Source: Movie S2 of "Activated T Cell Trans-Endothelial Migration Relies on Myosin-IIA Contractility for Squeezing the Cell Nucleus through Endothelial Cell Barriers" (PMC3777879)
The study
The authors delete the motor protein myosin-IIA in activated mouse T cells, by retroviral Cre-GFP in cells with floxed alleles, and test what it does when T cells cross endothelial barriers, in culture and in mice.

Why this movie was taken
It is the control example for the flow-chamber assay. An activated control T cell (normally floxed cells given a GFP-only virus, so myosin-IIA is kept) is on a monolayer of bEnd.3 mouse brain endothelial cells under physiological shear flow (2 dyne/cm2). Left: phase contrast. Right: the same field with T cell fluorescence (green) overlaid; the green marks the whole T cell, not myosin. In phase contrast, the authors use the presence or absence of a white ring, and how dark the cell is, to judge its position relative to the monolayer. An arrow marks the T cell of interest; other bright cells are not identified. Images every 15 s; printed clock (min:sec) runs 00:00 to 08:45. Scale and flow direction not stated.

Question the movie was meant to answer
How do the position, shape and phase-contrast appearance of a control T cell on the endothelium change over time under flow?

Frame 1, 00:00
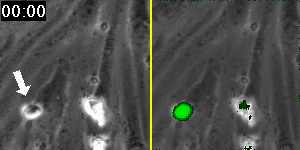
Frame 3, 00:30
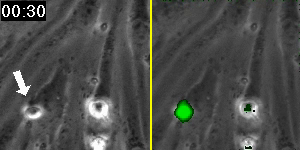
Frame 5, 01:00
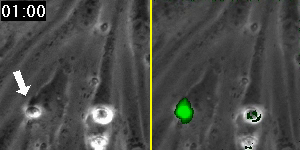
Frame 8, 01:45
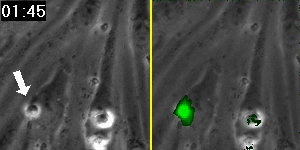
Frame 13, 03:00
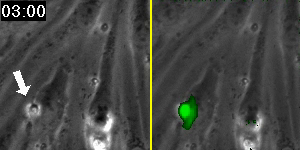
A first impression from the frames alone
Both cells send their dark lobe or body into an endothelial dark wedge that was already there. Seen: at 00:00 a tapering dark area between two bright border lines ends near the arrowed T cell, and a second dark strip along another border ends at the neighbour. The T cell gives up its first probe and moves into the side facing its wedge. The neighbour's ringless lobe from 02:00 also grows into its own strip. The T cell's wedge becomes darker and more sharply bounded between about 02:45 and 05:00, and it reaches well beyond the marker. Known: in other work, T cells favour permissive sites, which may be thinner or less stiff endothelium or loosened junctions. Inference: the wedges may be thin or retracted endothelial regions that exist before arrival and then open further, so the endothelium may partly set where the cell enters. With only two cells this could be chance, or arrest at that spot could have caused it.

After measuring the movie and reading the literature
Dark endothelial wedges deepen beside two T cells
In one film, two dark areas of the endothelial layer lie beside two T cells from the start and grow darker, but the one marked T cell mostly spreads beside its wedge, and the darkening did not repeat near T cells in a second film, so the film does not show that such areas choose where T cells enter.

The tests that the entry idea needs came out against it or could not be run. No label shows the height, membrane or junctions of the dark areas, so 'thin', 'retracted' and 'permissive' are untested. The one marked T cell did not favour its wedge: its new area overlapped it by 2% early, about 20% briefly at frames 13-19, then 4-10%, where geometry predicts 11%, and by frame 23 it had moved sideways and down while the wedge lies up and right. The darkening was absent where I could look for it again: in S4, 1 of 48, 0 of 50 and 0 of 47 dark strips near T cells darkened unusually, and as a group they lightened slightly more than distant ones. The same test finds a 15% drop if all near strips have it, but would often miss it in a third of them, and it was not timed to crossings. In S3 the first protrusions avoided dark endothelium and nearby dark patches lightened.

What is seen in S2 is narrower. Both dark areas, 2 of 2, are there from the first frame, and both darken. After correcting drift and brightness the outer wedge, outside the displayed marker, loses 7.3 of about 47 grey levels between frames 2-5 and 20-23; 0 of 491 same-shaped (overlapping) patches falls as much. Endothelium of equal starting grey loses about 2.5, the strip 3.6. The change is gradual over minutes, the borders brighten, and the wedge does not clearly widen. Contrast also rises 7-32% in three remote areas, against 86% in the wedge box, so focus or halo explains part.

The neighbour's dark lobe abuts its strip but then shrinks as the bright ring returns; its halo hid what was there at first. It is not a completed crossing.

T cells in S4 sit slightly nearer to dark strips than chance by one measure (p 0.015-0.33) and not by two others.

I favour ordinary recesses or edges of overlapping endothelial cells, deepened by local relief change plus a focus or halo gain; the cause is inferred. Dark in phase contrast usually means a longer optical path, so thinness is not the default reading.

Figure 2C shows both areas without comment; Figures 3, 4 and 5 do not measure them. Pre-existing crossing sites are already known for T cells at brain tricellular junctions (PMC8121105) and neutrophils at junctional protrusions (PMC8437435). What remains new is two dark areas that deepen in one film, cause unknown.

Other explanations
1) Pre-existing permissive thin or retracted sites that set entry and open further (first reader), ~5%. For: present first, T cell alongside, weak S4 proximity. Against: 0 of 1 entered the wedge beyond chance, no widening, 0 of 2 movies repeat.
2) Endothelial response to the T cell (contraction, thickening or a lifted edge), ~12%. For: local excess darkening and brighter borders. Against: starts gradually before clear descent; S4 near strips lighten, though S4 was not aligned to crossing times.
3) Pure focus, halo or display change, ~18%. For: contrast rises elsewhere, S4 absent. Against: wedge +86%, below all 491 patches.
4) Subthreshold or unshown T-cell material, ~5%. Green and red cells were mixed in this assay and S2 shows only green, so the neighbour may be a red KO cell (inference, untested). Against: the wedge pre-exists with a nearly fixed outline about 43 px long.

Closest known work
Nearest in system: PMC8121105 (opened in passages): T cells cross mouse brain endothelium under flow preferentially at tricellular junctions, VE-cadherin-GFP plus phase; same cells and flow, but the site is identified by a junction label. Nearest in idea: PMC8437435 (opened in passages): neutrophils cross at endothelial junctional protrusions present before adhesion, with more endothelial activity after crossing; quantified, different leukocyte. PMC8039384 (review, opened in passages): cites Martinelli 2014 for preference for compliant, low-F-actin areas or loose junctions; Martinelli itself (PMC4150060) not available. PMC6497229 (opened in passages): gaps form at vertices without a crossing cell. PMC9827561 (abstract only): ICAM-1 heterogeneity sets hotspots. Left as new: only the deepening of two phase-dark areas in one film, with unknown cause and no repeat.

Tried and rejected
Tests needed: (a) height, membrane and VE-cadherin of the wedges: cannot be run, no such label; (b) many crossings aligned in time against dark areas: not run, one marked crossing in S2; (c) does darkening repeat near T cells: run on S4, came out against; (d) remote endothelium control: run, wedge exceeds it but contrast also rises remotely; (e) entry into the wedge: run, came out against; (f) arrest near dark strips: run, weak or null. Wedge widening: none clear. First overlap used a mask 2 px off; panel offset is 150 px (r = 0.997) and it was redone. Two scripts failed and were rerun. ROI 'remoteL' was dropped because the arrow changes colour in it.

